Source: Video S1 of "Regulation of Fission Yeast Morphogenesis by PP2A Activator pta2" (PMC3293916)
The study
The authors delete pta2, a gene encoding a PTPA-type regulatory subunit of protein phosphatase 2A (PP2A), in the rod-shaped yeast Schizosaccharomyces pombe, and examine cell shape, growth pattern, cytoskeleton and polarity proteins in the mutant and in wild type.

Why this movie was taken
It is the wild-type reference for the growth-pattern analysis; a separate movie shows pta2-deleted cells. Live, unlabelled wild-type cells were mounted on agar pads and filmed at a constant 30°C by differential interference contrast (DIC, transmitted light, greyscale). There is no fluorescent marker; the image shows cell outlines and surface relief. Single panel, one field containing a small group of cells, 27 frames 10 min apart, total 4 h 20 min. No clock or scale bar is visible in the first and last frames, and no scale is stated for the movie. In the authors' terms, a cell's 'new end' is the one made by the latest division and its 'old end' is the one that existed before it.

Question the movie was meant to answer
At which end or ends does each wild-type cell grow, and when, over the period filmed?

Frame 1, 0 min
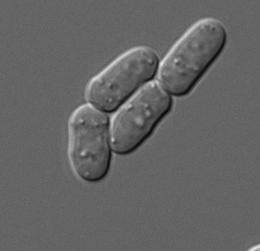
These are four complete wild-type fission yeast cells, each a walled rod that keeps its width and lengthens only at its tips. From other work, microtubules carry landmark proteins such as Tea1 and Tea4 to the ends, where active Cdc42 and the formin For3 organise actin cables that direct secretion and wall synthesis, while turgor drives the softened tip outward. A newborn cell normally resumes growth at its old end. Later, in G2, the new end also starts, a switch called NETO (new end take off). Elongation then stops for mitosis and septation. The movie asks when each end grows when Pta2, a PP2A regulator, is present.

The cells look recently born: all are short, roughly twice as long as wide, and none shows a septum. They probably form two sister pairs, because the two rods on one side meet end to end at an angle, as do the other two. If so, the abutting ends are the new ends and the far ends the old ones. Later tip extension can test this, though one frame cannot show growth or certify ancestry. DIC also reveals small granules inside, probably lipid droplets or other organelles, but not the polarity machinery itself.

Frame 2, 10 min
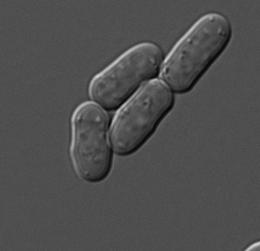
The cells are probably still finishing separation while tip growth gets under way. At the two presumed sister junctions, ends that were flattened against the neighbour now bulge into rounder domes. This is clearest in the lower cell of each pair, where contact has narrowed toward the tip. In newborn fission yeast, glucanases dissolve the primary septum and turgor pushes the freed septal wall outward, so this rounding supports the idea that the abutting ends are new ends. Some of it could also be a change in focus.

The rods look slightly longer, by about a few percent, with no obvious widening. That fits slow elongation, but the whole group and the cell at the field edge also shifted, so the gain cannot yet be assigned to old or new ends. Rounding of a new end also adds a little length without NETO, so it should not be counted as new-end growth. Granules inside have rearranged, probably through organelle movement plus the focal shift. No septum has formed.

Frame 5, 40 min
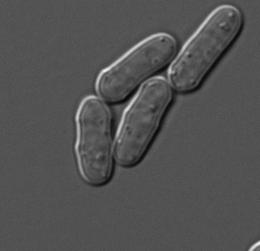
All four cells are now clearly elongating, each by roughly a tenth in 30 minutes, with gradual lengthening and no septum. Stable wall shoulders, possibly division scars, help show where the length is added, because wall behind the growing tip stays largely fixed. In the shortest, near-upright rod, the distance from the lower shoulder to the far, presumed old, end gained about twice as much as the stretch beside its presumed sister, where continued rounding could supply the smaller gain. The outermost rod also extends mainly at its free end. Both fit old-end growth before NETO, with secretion and wall synthesis probably focused at that tip.

Assignment is less certain for the two inner cells: one pivoted as a gap opened between it and its neighbours, so its tip displacement is not all growth. The domed presumed new ends persist through repeated focus changes, strengthening the earlier reading of post-division rounding. The apparent slimming comes and goes with focus, so it is not evidence that the cells narrowed.

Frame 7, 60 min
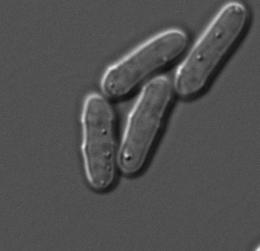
All four cells keep elongating, by about 5 to 8% in 20 minutes, and most of the reliably placed growth is still at the old ends. Wall scars stay a constant distance apart, so the side wall is not stretching and new wall must be added at the tips. Using them, the two inner cells can now be assigned better: in each, the stretch from scar to far tip lengthened while the wall near the sister changed little. Exocytosis and glucan synthesis are therefore probably still concentrated at the old tips, before NETO.

The short upright cell is a possible exception. Its presumed new end also extends farther past its scar, but mainly in the last, differently focused frame, so blurring or late rounding could explain it. NETO would require continued extension.

The outermost cell and its presumed sister no longer touch, consistent with completed separation, probably helped by growth and drift. No septum is visible.

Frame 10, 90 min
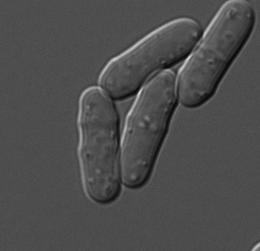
Tip growth continues in all four cells, and two are now probably bipolar. In the short upright cell the two side-wall scars stay the same distance apart while both end segments lengthen. By 80 min, at a focus similar to 60 min, its presumed new end had gained as much as its old end. This strengthens the earlier hint of NETO, in which the polarity machinery probably also directs actin-guided secretion to the second tip. The inner cell paired with the outermost one makes the same switch more sharply. Its new-end segment was constant from 40 to 60 min, then gained roughly three quarters as much as the old end from 60 to 90 min, while its own wall marks kept their spacing. In both cells this came before any septum was visible, as expected for a G2 event.

The other inner cell still gains most clearly from scar to old tip, with a new-end gain less than half as large. The outermost cell's presumed new end also advances a little beyond its shoulder, but its old end has reached the field edge, so its growth is harder to divide between ends. A faint transverse feature near its middle could be a nuclear boundary or an early division site, but is not yet a convincing septum.

The sudden widening at 90 min accompanies a focal change, so it does not show isotropic growth. The cells now press tip against flank, which may begin to bend or displace them.

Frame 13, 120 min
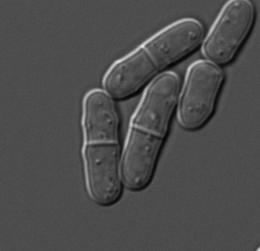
All four cells have stopped elongating and are dividing. The three that remain whole keep nearly the same length while a septum crosses the middle of each. Known from other work, growth halts in mitosis as Cdc42 and secretion leave the tips, then a contractile actomyosin ring guides septum synthesis at the division site.

The outermost cell leads. Its septum is clear at 100 min, where the faint feature lay at 90 min, so that was probably an early division site. By 110 min the daughters hinge apart, and by 120 min they are nearly separate. Glucanases probably dissolved the primary septum while turgor domed the flat ends, supporting the earlier rounding explanation. The lower daughter's displacement is therefore mostly separation, not tip growth.

Both inner cells follow, with the upright cell last at about 110 min. Its probable NETO thus preceded septation. The outermost daughters now have directly observed new ends, so their next growth can be assigned without inferred ancestry.

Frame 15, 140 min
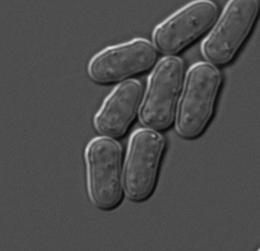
All three remaining septated cells have now split, so the four mothers have given eight daughters. The two inner cells, still joined at 120 min, were apart by 130 min. The upright cell kept its septum then but had separated by 140 min, its smaller daughter swinging aside. Separation therefore takes 10 min or less after a longer septated phase, probably because glucanases cut the primary septum and wall edge and turgor then springs the halves apart.

Each flat septal face became a dome. The central and upright pairs' combined lengths rose by nearly a fifth, a jump coinciding with separation and thus probably mostly reshaping of new ends, not polarized growth or NETO.

The outermost cell's lower daughter, separated earliest, is already about a tenth longer. Its scar-to-old-end segment gained more than its directly identified new end, suggesting that old-end growth has resumed, although focus makes this provisional.

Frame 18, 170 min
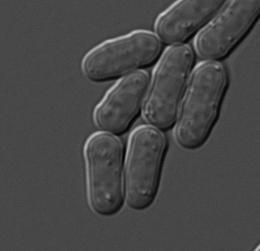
The daughters have resumed polarized growth, about 30 to 50 minutes after division. The six still wholly visible are each longer by roughly a tenth, after allowing for the focus change that also makes them look wider. No septum has persisted. In other work on rapidly growing fission yeast, S phase is completed around cell separation, so these cells are probably in early G2, with Cdc42 and secretion back at the tips after serving the septum.

Several old ends clearly extend. In the central daughters, the far tips advance away from the division that made them, the upper one growing past its wall scar into the gap below a neighbour. The two lowest cells also lengthen mainly at their free old ends. This supports old-end-first growth, although new ends show smaller gains that residual rounding or focus could explain. The outermost cell's lower daughter gains beyond its scar on both sides, so early new-end growth there remains possible.

Contacts are tightening as the central tip meets a neighbour, so pushing now contributes to displacement.

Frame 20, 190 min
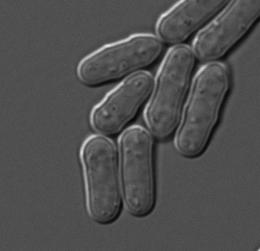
Elongation continues in all six wholly visible daughters, by about 6 to 10% in 20 minutes, and most assignable growth is still at old ends. Secretion and wall synthesis are therefore probably still concentrated there, as expected before NETO. In the leftmost daughter, the stretch from scar to free old tip lengthens several times more than the new-end cap. The outermost cell's lower daughter also gains mainly beyond its old-end scar, which weakens the earlier suggestion of early new-end growth. The sharper, slimmer outlines at 190 min reflect focus, so small new-end gains remain unresolved.

The upper central daughter shows why displacement can mislead. Its old tip barely advances against the neighbours, yet that tip's distance from its scar increases; the scars and new end move the other way. Turgor-driven growth at the confined tip probably pushes the body backward. Between 180 and 190 min, its sister, the cell below that shared its septum at 120 min, pivots aside and the new end slips past. No septum is visible.

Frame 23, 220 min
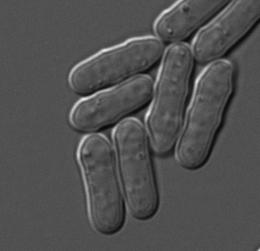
Two daughters have now probably undergone NETO, while the six wholly visible cells lengthen by roughly 13 to 19% in 30 minutes. In the upper central daughter, the new end extends far beyond its lower wall scar, gaining about as much as the confined old end. That gain is too large for residual rounding, more than an hour after separation, so backward pushing no longer explains all the new end's advance. The outermost cell's lower daughter also begins to grow at its new end, mainly from 200 to 210 min: the cap beyond its shoulder lengthens although its two wall scars keep their spacing. The old end still gains somewhat more. Secretion and wall synthesis probably now operate at both tips in these cells.

The leftmost daughter and the left bottom cell still extend mainly at old ends, by about three times their small new-end gains, so the switch is not synchronous.

The small daughter pivots, mainly after 200 min, to lie along its neighbour's flank. Its upper tip is the old end, inherited from the upright mother, and its lower tip came from the septum; two wall scars travel with it. It lengthens mainly at the old end, which stays against the upper central cell, so tip growth there probably pushes the body back and swings the free new end outward. No convincing septum has formed, consistent with continuing G2.

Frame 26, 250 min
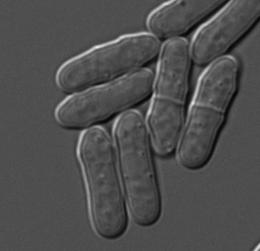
The daughters are now at different cell-cycle stages: two have entered division while four keep growing. The outermost cell's lower daughter and the upper central daughter each show a complete septum near mid-cell at 250 min, absent at 240 min. They gained only about 4-5% in length in 30 minutes, consistent with growth machinery moving from the tips to the division site, probably after mitosis. The first cell descends from the earliest mother to divide, whose septum was clear at 100 min, so its cycle lasted about 150 min.

Probable NETO again precedes septation in both. In the outermost cell's daughter, most of the last growth, before 240 min, was at the new end, while the old end nearly stopped, so it divided after a clear bipolar phase.

The other four lengthen by roughly 8-17%, most in the small and right bottom daughters. The leftmost daughter gains by similar amounts beyond both scars, so it has now probably joined NETO. The left bottom cell still gains mainly at its old end.

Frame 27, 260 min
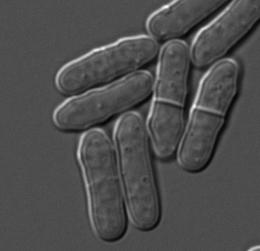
A third daughter, the left bottom cell, has probably begun septation: a faint line crosses near mid-cell, strongest at its two edges, as expected for a septum growing inward behind the contractile ring. Its length no longer changes, consistent with secretion having left the tips. Its growth was mainly at the old end; its new end gained only about 5% of the cell's length, from about 210 to 240 min, so any NETO was late and weak.

The two septated cells have also stopped elongating. Their septa stand out more strongly, probably as secondary septum is laid down on both faces, though sharper focus may contribute. Neither has split, so glucanase digestion has not yet freed the daughters.

The right bottom cell and the small daughter gain only about 2%, barely resolvable, and the leftmost daughter shows no clear gain.

Overall, wild-type cells resumed growth mainly at old ends, several added substantial new-end growth before septation, and all that divided stopped elongating to do so.

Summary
Fission yeast lengthens by adding wall at its tips, then diverts growth to mid-cell to divide. From other work, Cdc42 and actin cables direct secretion to the tips, and turgor extends them. None of these is visible here.

From 10 to 60 min, four young cells elongated mainly at presumed old ends, while side-wall scars kept their spacing. From 60 to 90 min two of them, the upright cell and the inner cell paired with the outermost one, probably became bipolar. Elongation stopped as septa crossed mid-cell, from about 100 min, and all four mothers had separated by 140 min. The flat septal faces then became domes, probably under turgor after glucanases cut the primary septum.

By 170 min the daughters were elongating again, mostly at old ends. Three probably added substantial new-end growth between about 200 and 250 min. Two had complete septa at 250 min, and a third probably began one by 260 min. The earliest lineage took about 150 min from septum to septum.

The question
The movie answers this for several cells. After division most growth was at the old end, shown by scar-to-tip distances at 40–60 min and, best, 170–190 min, when the new ends came from observed divisions. Later, growth was added at the new end. The clearest switch is in the lower inner mother, whose new end was still from 40 to 60 min and then extended while the scars kept their spacing. The upright mother did the same by 80 min, the upper central daughter and the outermost cell's lower daughter by 220 min, and the leftmost daughter by 250 min. The remaining measurable cells gained less at the new end. Elongation stopped around septation (100–120 and 250–260 min). This fits old-end-first growth followed by NETO, as in other wild-type movies, where nearly all cells undergo NETO before septating (PMC3475658). Focus changes, rounding, pushing and the field edge still limit the timing to roughly 10–20 min. The movie alone cannot show what Pta2 does.

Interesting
1. The upper central daughter's new end is narrower than the wall behind its scar at 260 min, and the outermost cell's lower daughter shows a milder taper. The new growth zone may be smaller, or neighbours may squeeze it. The taper is fairly clear, the cause unknown. Compare isolated and confined cells using labelled active Cdc42 and a wall stain.

2. The outermost cell's lower daughter grew first at its old end and later, just before septation, mostly at its new end, yet its septum lies near mid-cell. The nucleus probably recentres as the cell grows, as known from other work. Placement is clear, the mechanism inferred. Track a nuclear marker with and without brief microtubule depolymerization.

3. The small daughter was shorter than its sister at 140 min, grew proportionally more, and had no septum at 260 min when that sister had probably started one. This could reflect size control delaying mitosis, but one pair is weak evidence. Follow many unequal sisters to division, measuring birth and division lengths, in wild type and size-control mutants.

